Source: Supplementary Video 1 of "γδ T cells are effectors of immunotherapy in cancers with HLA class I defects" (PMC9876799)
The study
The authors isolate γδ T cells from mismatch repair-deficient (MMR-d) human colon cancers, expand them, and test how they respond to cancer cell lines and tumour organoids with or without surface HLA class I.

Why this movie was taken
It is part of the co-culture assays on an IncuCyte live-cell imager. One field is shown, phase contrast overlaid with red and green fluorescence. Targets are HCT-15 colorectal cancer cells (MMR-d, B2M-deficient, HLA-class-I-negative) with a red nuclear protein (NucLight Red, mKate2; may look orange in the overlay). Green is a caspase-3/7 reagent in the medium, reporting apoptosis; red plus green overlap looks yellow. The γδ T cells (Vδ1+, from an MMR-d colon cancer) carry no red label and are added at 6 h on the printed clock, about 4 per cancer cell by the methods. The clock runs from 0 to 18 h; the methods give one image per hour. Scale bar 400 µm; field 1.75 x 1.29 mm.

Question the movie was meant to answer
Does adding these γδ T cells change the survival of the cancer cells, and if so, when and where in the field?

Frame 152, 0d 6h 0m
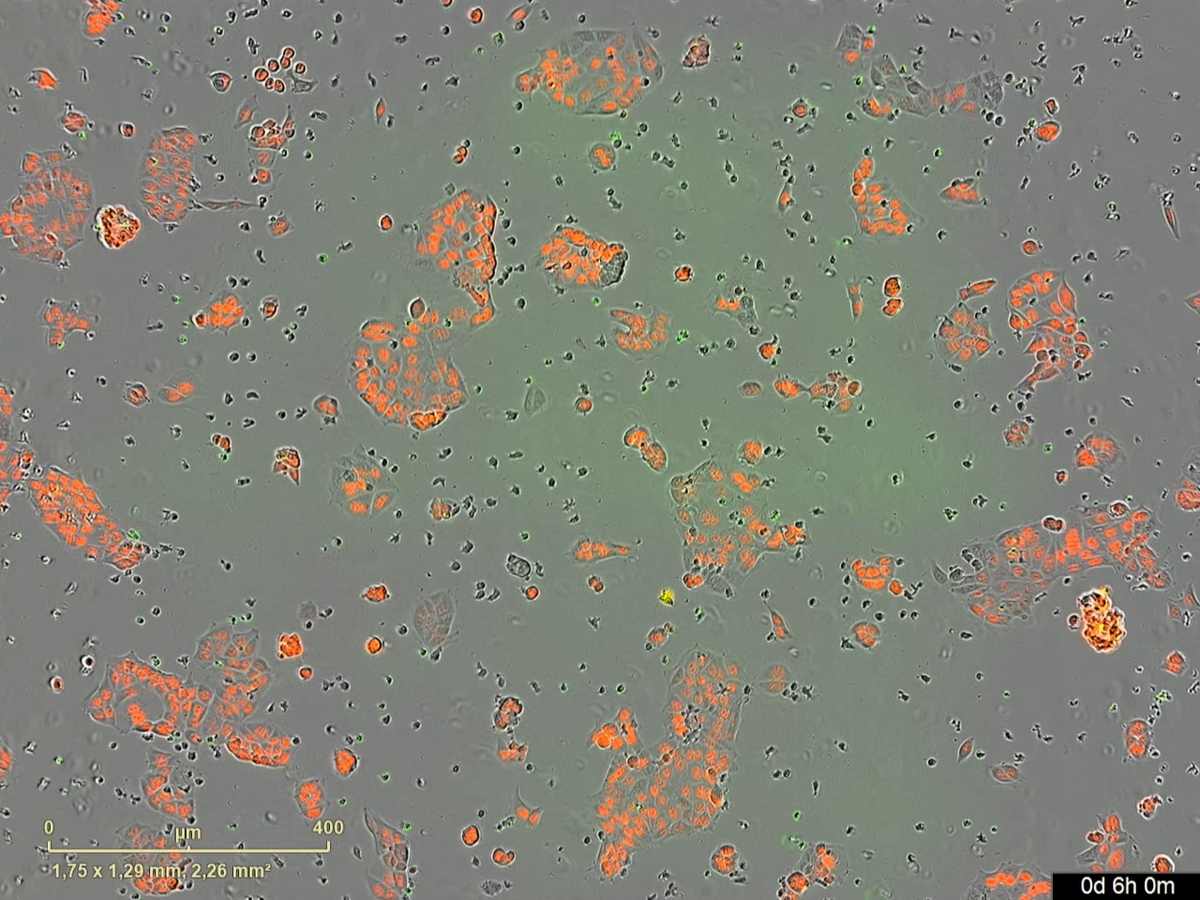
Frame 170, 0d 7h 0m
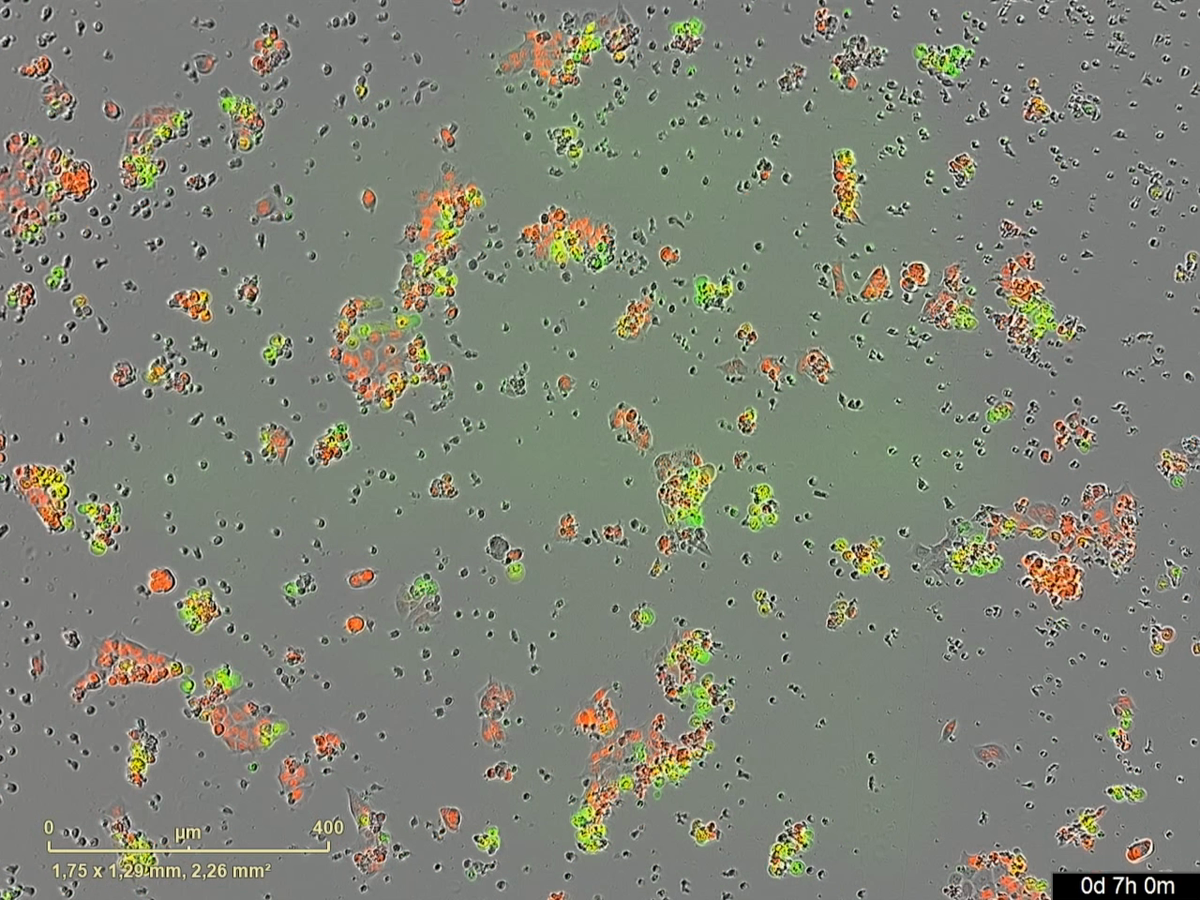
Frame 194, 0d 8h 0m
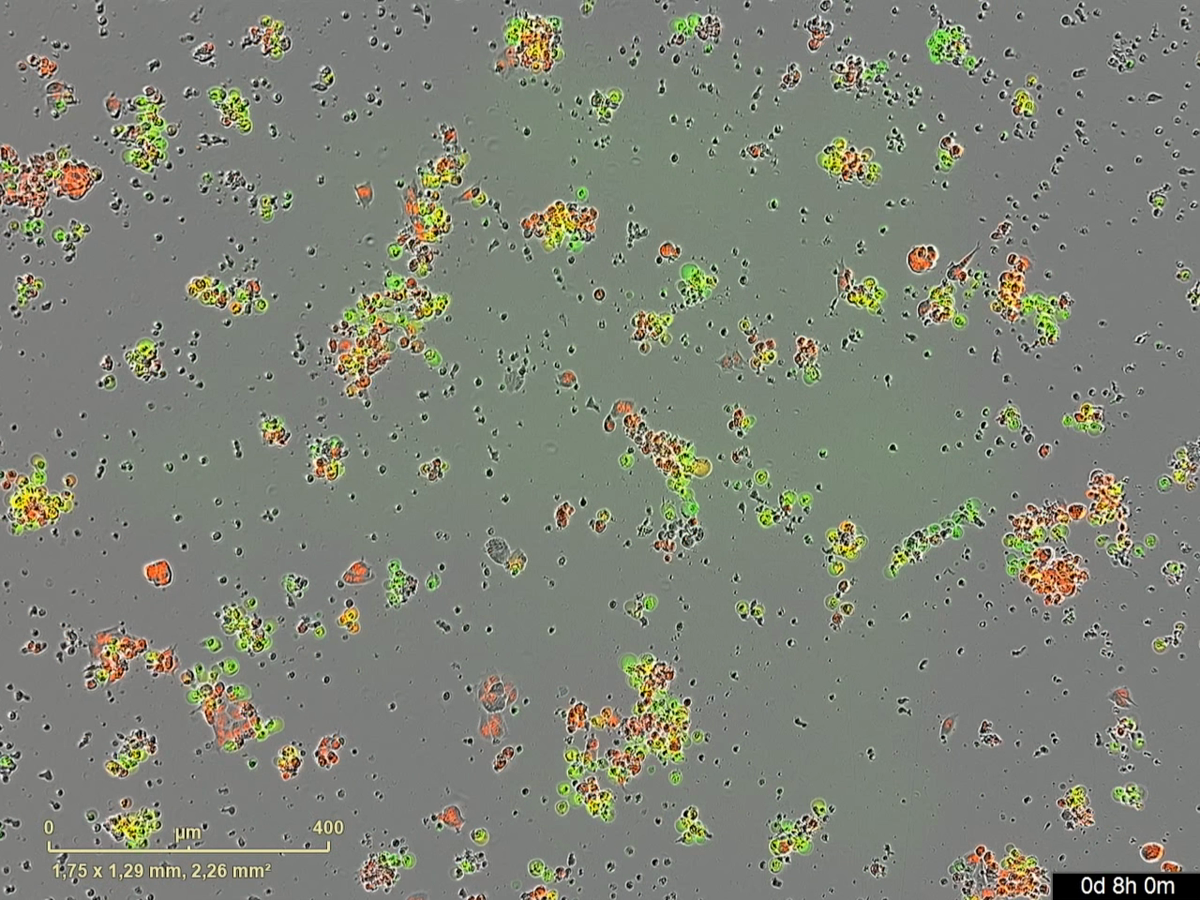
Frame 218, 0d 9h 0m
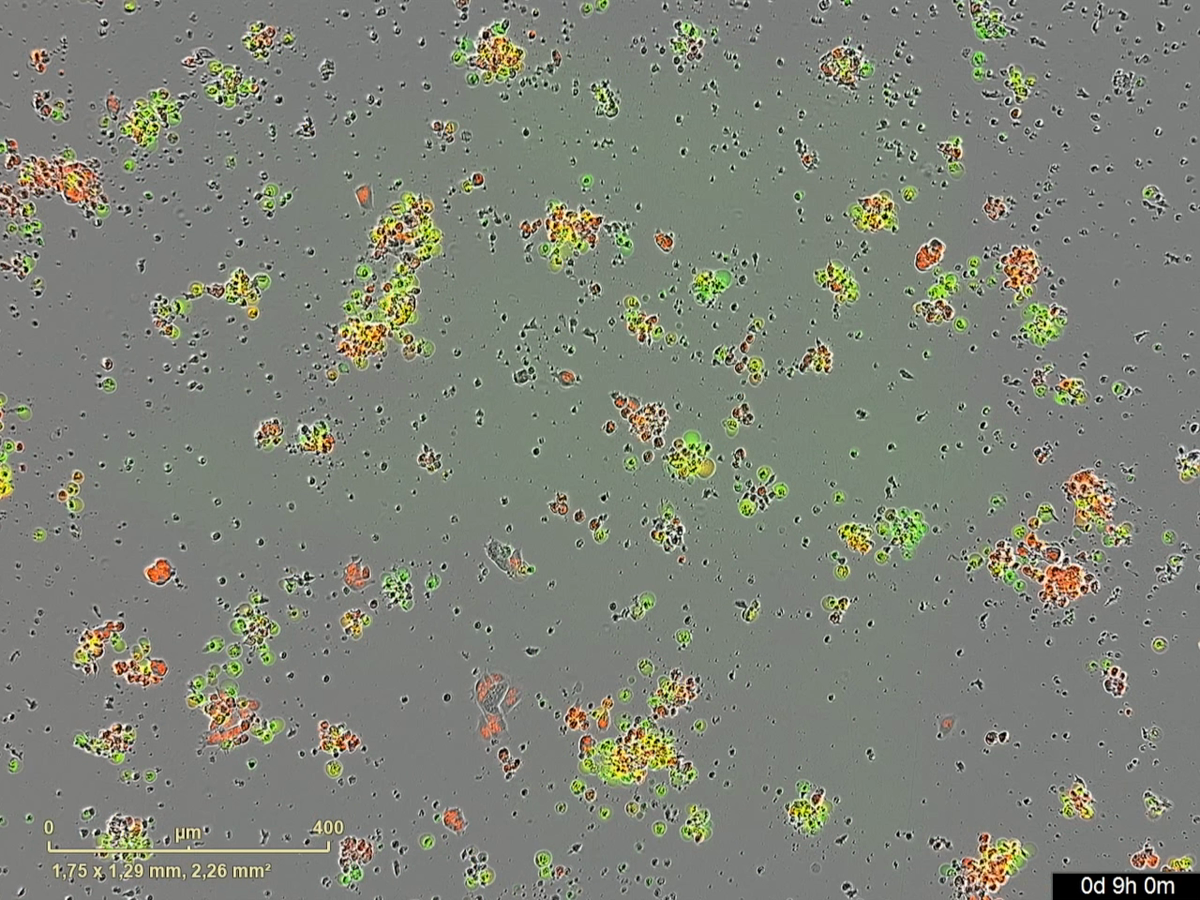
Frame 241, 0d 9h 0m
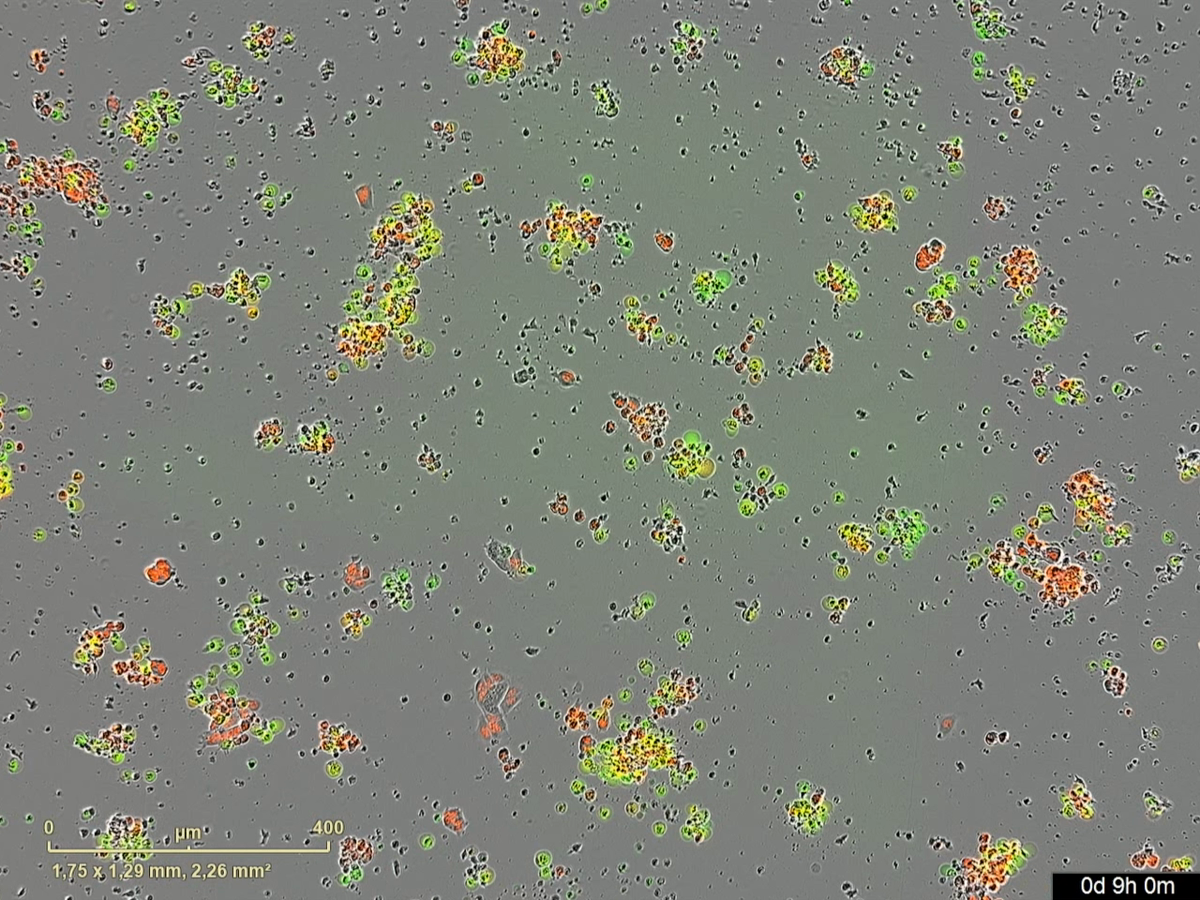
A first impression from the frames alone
A longest-lived holdout looks like a newcomer that attached after the γδ T cells arrived. Seen in frames: I cannot find this compact multi-nucleus group at its later site at 5 or 6 h. At 6 h a similar bright group lies near the curved island, roughly 100-200 µm away. By 7 h a compact group sits at the later site, then holds its place, elongates by 12-14 h and stays caspase-3/7-negative until it collapses at 15 h. Inference: it may be a loose cluster resuspended by the T cell addition that settled and re-adhered during the attack. The notes treat it as a resident. Delayed death would then reflect arrival after the first wave of contacts, compact form or recent detachment, and not weak recognition. Identity across the one-hour gap is uncertain.

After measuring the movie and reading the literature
Resettled tumour clumps die later than attached neighbours
In one field, three of three sizeable clumps of cancer cells that first appeared in the hour the γδ T cells were added showed the death signal later than most attached clumps of similar size, although some small attached groups lasted about as long and the cause is untested.

What is untested comes first: nothing here manipulates detachment, and hourly images cannot show the clump travelling. Cause is inference from three objects in one field.

Most HCT-15 islands begin to die within an hour of meeting the γδ T cells; the green-plus-yellow share of coloured pixels jumps from 0.01 at 6 h to 0.47 at 7 h. The first reader saw a compact red clump that lasted to 15 h and asked if it had only just arrived. At its site it had: no red cells lie there at 5 or 6 h. At 6 h a clump of similar size and brightness sits about 200 um off, in a spot empty at 5 h. That they are one clump is likely but inferred.

Two larger clumps appear in the same interval, while four earlier intervals gave only tiny objects. The methods suggest why: medium was aspirated and replaced when T cells went in. With one mask applied to everything, newcomers are not special at 7 h, when 7 of 36 other large objects are equally unaffected. At 8 and 9 h they stand out: 0, 0.10, 0.15 and 0, 0.20, 0.03, while 0 of 27 and 0 of 23 other large objects are below 0.1. Two then merge with islands and turn yellow, so only the isolated clump is a clean case to 14 h.

Several results cut against a simple arrival story. Two small resident groups stay red to 13 h, one retaining red nuclei at 16 h, so the clump is not plainly the longest holdout and arrival is not necessary. The clumps are in the first image with T cells, and small dark cells seem to touch the isolated one without immediate death, so missing the first contacts is weak. T cells look sparse around it after 9 h, a live rival. Chance is another.

Literature points both ways: detached cells lose MICA and resist NK cells, but round single cells are killed more readily than flat ones. NKG2D-ligand blocking barely affects CRC94 killing of HCT-15, so ligand loss is unlikely if this is CRC94. Multi-hit killing can explain survival after contact.

The paper's killing data are image-averaged, and Video 2 has no newcomers to test. The modest message: medium exchange may add a late-dying target group to such wells. Seeding pre-formed clumps beside attached islands, imaged every few minutes, would decide it.

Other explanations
1) Chance tail of killing times, about 35%. For: 7 of 36 other large objects are equally unaffected at 7 h; small residents last to 13-16 h; n=3, one field, post hoc. Against: 3 of 3 newcomers low at 8-9 h against 0 of 27 and 0 of 23 others below 0.1.
2) Few local T cells as the main reason for A, about 25%. For: dark blobs within 60 px of A are 4,3,1,0,1,0,1,1 at 7-14 h against a field mean of 3.1 falling to 2.2. Against: contacts visible; among residents green share at 7 h did not follow blob density (rho 0.11, p=0.30). The detector undercounts touching cells, so neither result is strong.
3) Less NKG2D ligand after detachment, about 8%. For: MICA falls on detached cells (PMC5243850); HCT-15 is MICA/B-positive (Fig. 3b). Against: ligand blocking barely changes CRC94 killing of HCT-15 at 12 h (Fig. 3h), if the movie is CRC94, which its legend does not name.
4) Optics hide green in raised clumps, about 10% for B and C, lower for A. For: B and C are out of focus at 6 h. Against: A is sharp 7-14 h and its 15 h change is a breakup.
5) A is a resident that migrated, about 8%. Against: empty origin and site; no such move by a multi-cell object in earlier intervals.
These overlap, so they need not sum to 100%.

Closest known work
Nearest, opened as keyword passages, not in full: PMC5243850: detached or spheroid cells lose MICA and are less susceptible to NK killing. Same direction; differs in NK effectors, days-long spheroids or natural detachment, and no time-lapse of clumps beside attached cells. 
PMC9647090 (passages): round, non-attached single tumour cells are killed MORE readily by NK and T cells. Opposite direction; single cells, so it speaks against detachment alone as protection. 
PMC8410835 (passages): several CTL hits are needed; lag 1.8 h; survival at low CTL density. Explains survival after contact; differs in CD8 CTL, no attachment test. 
PMC5951939, PMC12520373 (abstracts only): Vδ2 and NK killing of spheroids. 
Left as new: only that clumps appearing at medium exchange form a separate late-dying group within one γδ T cell assay well (3 of 3, one field).

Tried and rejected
Shifted 6 h footprints cannot follow moved newcomers: by that measure A reads 0.97 and 1.00 at 8-9 h and B 0.33 at 9 h, because the footprint covers other cells. Replaced by own-mask segmentation of every object at each hour, which has the limit that 'other objects' are not tracked from 5 h and may include T cell and debris aggregates. That test went against distinctiveness at 7 h (7 of 36). An earlier estimate that 1 of 29 larger resident footprints was below 0.1 at 8 h agrees in direction but used a different mask. Phase correlation across 6 to 7 h was inconsistent. Newcomers after 6 h were not sought because islands retract. Checks returned no output and are not used.

